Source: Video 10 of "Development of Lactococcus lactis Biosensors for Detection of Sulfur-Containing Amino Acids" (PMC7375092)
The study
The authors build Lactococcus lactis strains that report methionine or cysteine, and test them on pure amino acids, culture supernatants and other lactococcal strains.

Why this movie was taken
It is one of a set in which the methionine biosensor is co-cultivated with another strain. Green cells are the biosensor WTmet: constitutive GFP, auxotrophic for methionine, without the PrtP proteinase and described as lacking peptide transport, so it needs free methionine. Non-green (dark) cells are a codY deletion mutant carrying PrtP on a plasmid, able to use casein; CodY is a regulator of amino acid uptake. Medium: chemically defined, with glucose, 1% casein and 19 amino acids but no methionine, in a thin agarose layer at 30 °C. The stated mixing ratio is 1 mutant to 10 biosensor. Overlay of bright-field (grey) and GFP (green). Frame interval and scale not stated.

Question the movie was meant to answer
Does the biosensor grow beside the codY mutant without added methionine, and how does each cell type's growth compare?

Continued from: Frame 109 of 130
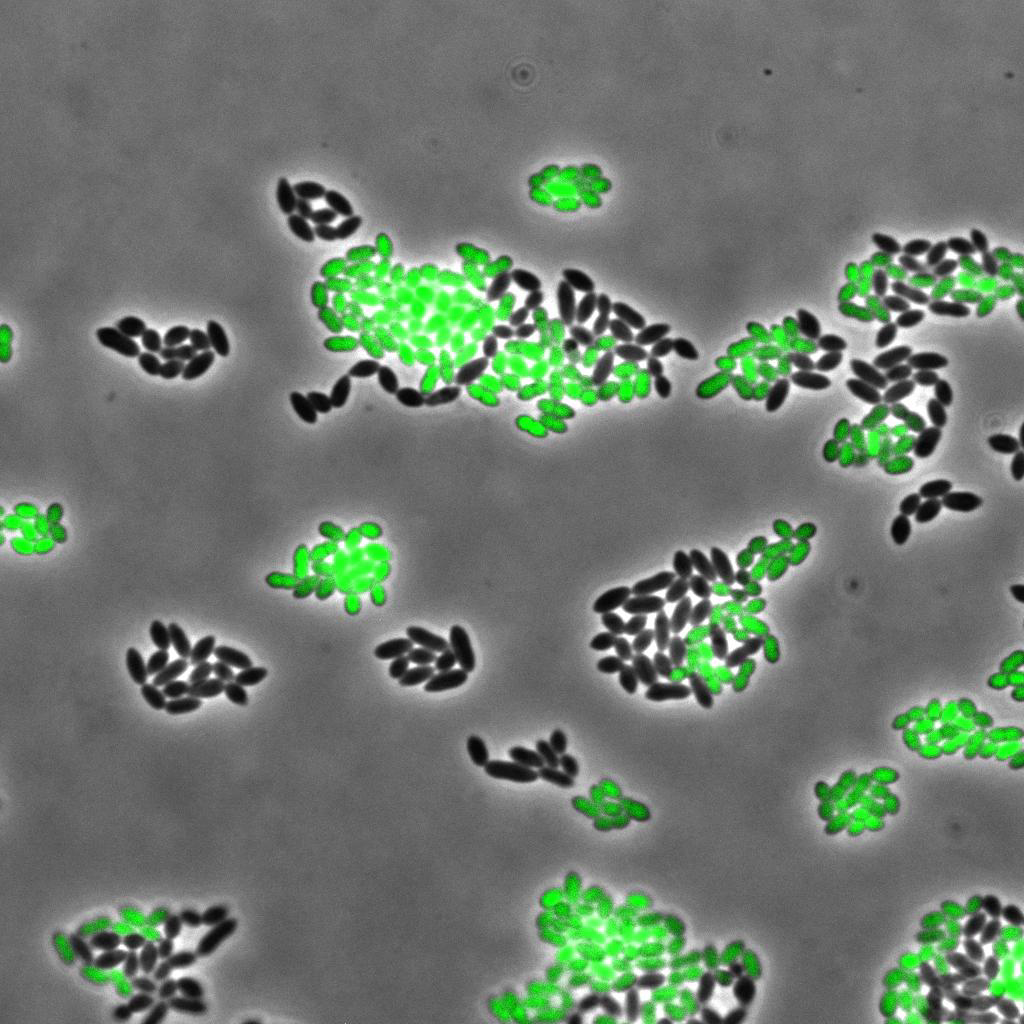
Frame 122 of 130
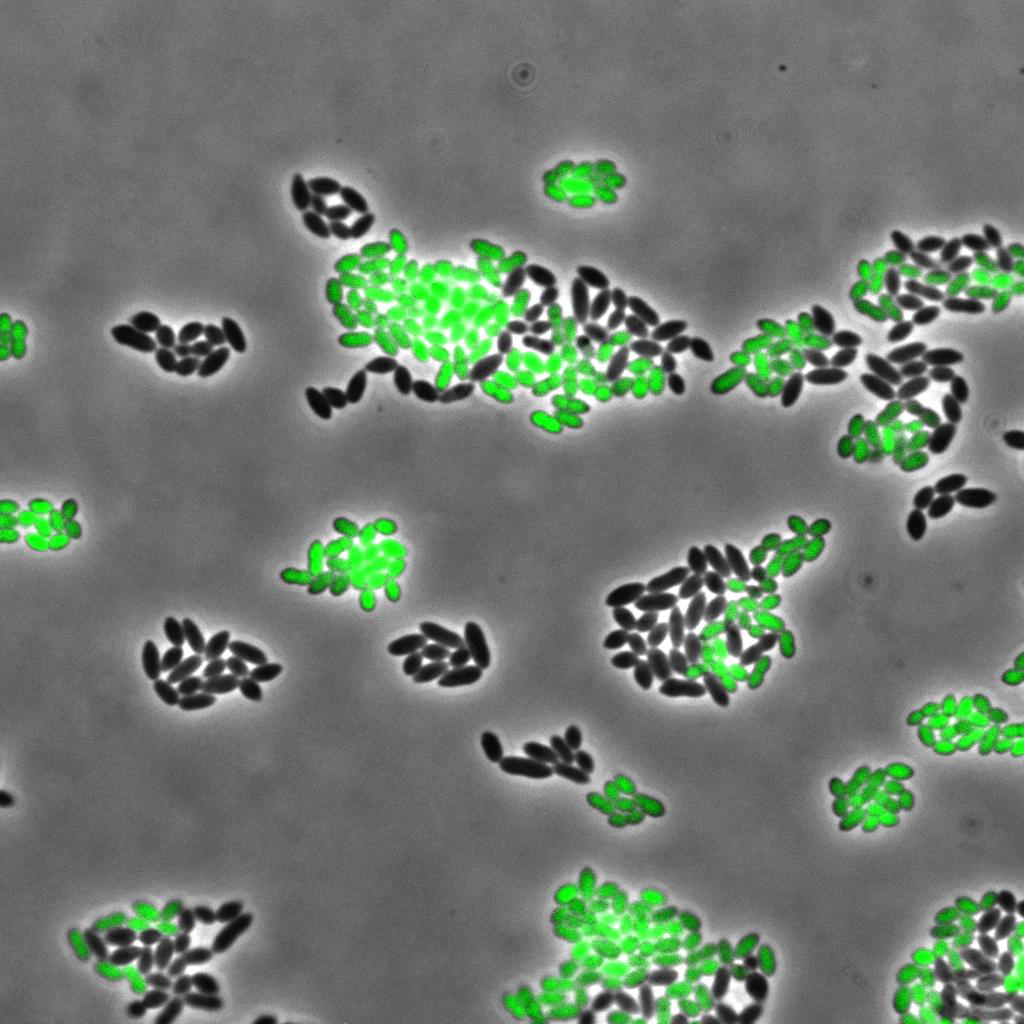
The biosensor remains at a standstill, and the codY mutants have almost joined it across these thirteen frames. Mutants gain only about 1-2% in area, but a few constricted cells still complete their divisions early in the interval. At the rim of the largest mixed colony one mutant separates into two daughters, and a neighbour's waist narrows further. In the compact mutant group nearby, the two lobes of the long cell part more clearly. The five-cell chain and the long bent chain keep their cells and junction angles. Biosensor colonies neither widen nor gain cells; the field simply shifts as a whole.

The biosensor shows no delayed recovery even where mutants wedge between its cells. A slow build-up of methionine from casein breakdown therefore remains unsupported, although acid or another shared stress could now hide such a supply. Loss of CodY derepresses peptide transporters (PMC7117943) and the methionine-carrying permease BcaP (PMC7058034), so the mutant may both use peptides itself and recapture what leaks.

Cell outlines persist without visible lysis, so the biosensors look arrested rather than disintegrating, though their viability is untested. Their GFP declines by a few percent, which gives no sign of renewed synthesis.

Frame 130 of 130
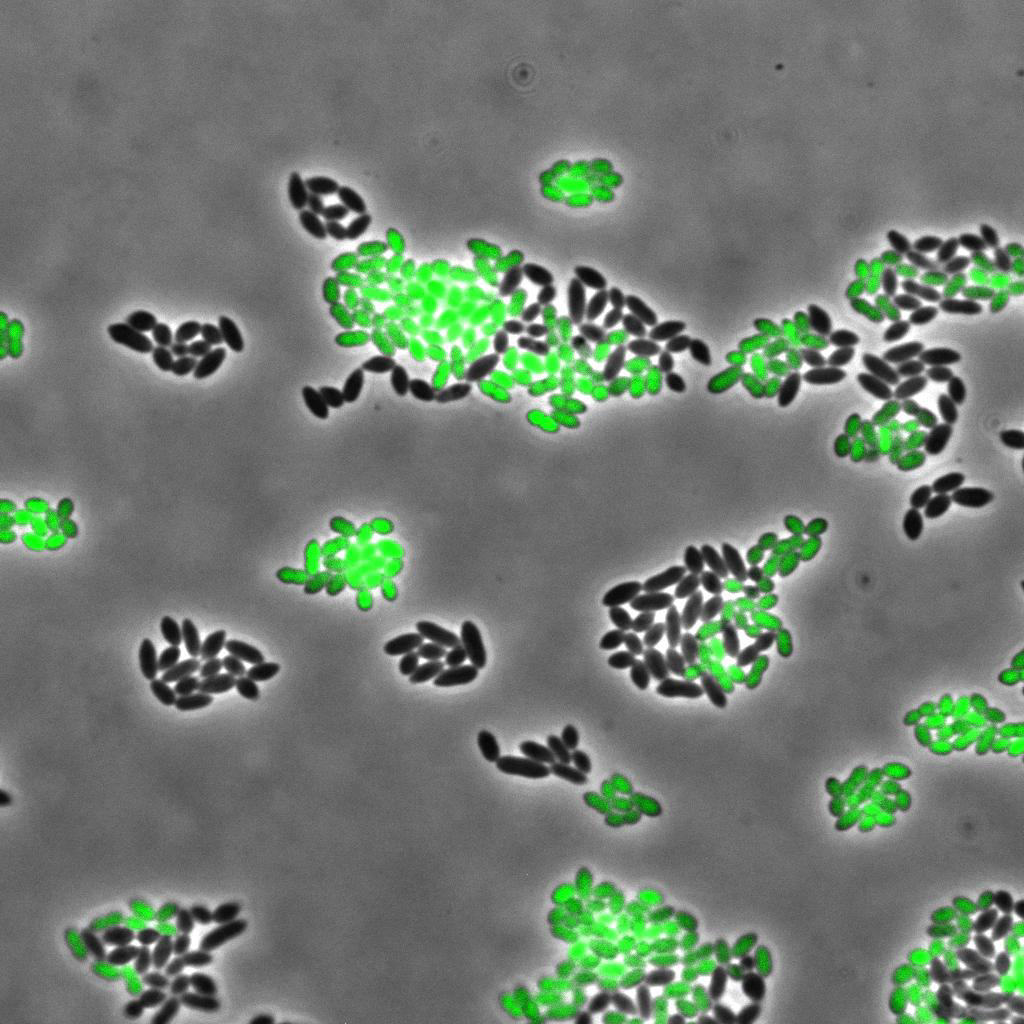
Both strains end the movie at a standstill. The five-cell codY mutant chain, the long bent chain and the biosensor microcolonies keep the same cells, constrictions and contacts over these last eight frames, apart from a slight drift of the whole field. GFP stays inside intact biosensors, so there is still no sign of lysis or renewed growth.

Taken together, the biosensor grew first and stopped early, while the mutant started slowly and kept dividing well after that. This fits a biosensor living on a limited methionine supply and a mutant feeding itself from casein, with too little shared to sustain its neighbour. In the companion movie with a CodY-intact PrtP strain, the biosensor hardly divides while its partner spreads over the field. Carryover and free methionine in the casein would be expected there too, so the early growth here probably owes something to the codY mutant. A faster-growing partner that grabs the same small supply could produce that contrast as well. Biosensor alone on casein, and a rescue with added methionine, would separate carryover from leakage and limitation from shared stress.

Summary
The codY mutant carries the proteinase PrtP, which can cut casein into peptides it can use. The biosensor needs free methionine, so its growth reports any that is carried over, contaminating or released. No clock or interval is given, so times are frame numbers.

At frame 1 both strains were sparse pairs and short chains. By frame 16 the biosensor had divided about twice or more, while isolated mutants lagged. Its growth faded from about frame 15, with a gain of only about a fifth from frames 16 to 28, and it gained less than a tenth afterwards, whether or not it touched mutants. The mutant kept growing: one isolated pair at frame 28 was a chain of four by frame 44 and five by frame 81. Mutant growth decelerated steadily, from about 15-40% in area over frames 28-44 to a few percent over frames 81-96, and a few constricted cells still finished dividing between frames 96 and 122.

The early methionine supply probably ran out for the biosensor, while the mutant fed itself from casein. The mutant's late slowdown, perhaps from acid or limited peptides, is unexplained. Neither strain visibly lysed.

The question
Partly. The biosensor grows beside the mutant without added methionine, but only briefly. It grows faster at first (frames 1-16) and nearly stalls by frame 28, whereas the mutant starts slowly and continues, ever more slowly, to about frame 120 (compare frames 28, 44, 81 and 122). Sustained feeding by this mutant is therefore not supported.

Companion movies help. Beside a CodY-intact PrtP strain (Movie 9) or strain SK11 (Movie 5) the biosensor hardly divides while its partner spreads, and beside a rel mutant with PrtP (Movie 11) it grows extensively. Carryover or free methionine in the casein would be expected in all of these, so early growth here probably depends partly on the partner: the codY mutant may release some methionine, or may grow too slowly at first to take it all. Loss of CodY raises expression of BcaP, which can carry methionine (PMC7058034), so recapture could later cut the supply. These are separate experiments with different starting densities, so the contrast is suggestive. Unknown intervals prevent growth rates, the early field shift limits tracking, and roughly equal visible starting numbers differ from the stated 1:10.

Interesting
Mutant cells at chain ends and colony rims often look longer than inner ones (frames 28 and 130). Outer cells may capture more casein peptides or be less confined. I am moderately sure of the pattern, not the cause. Lineage tracking on casein versus free amino acids, at different agarose stiffnesses, would separate these.

Mutant cells become about a quarter larger on average between frames 16 and 130, while biosensor cells stay about the same size. Slow growth on casein may delay division more than elongation. I am moderately sure of the change, not the cause. Measuring cell length and septa in the mutant and its PrtP-bearing parent would test it.

Biosensor GFP more than doubles as growth stops (frames 16 to 28), and cells in one microcolony differ (frame 63) despite a constitutive promoter. Undiluted synthesis or maturation could raise it, and uneven expression, stacking or local pH could vary it. I am sure of both patterns, unsure of their origin. Focal stacks with a second, pH-insensitive reporter would help.

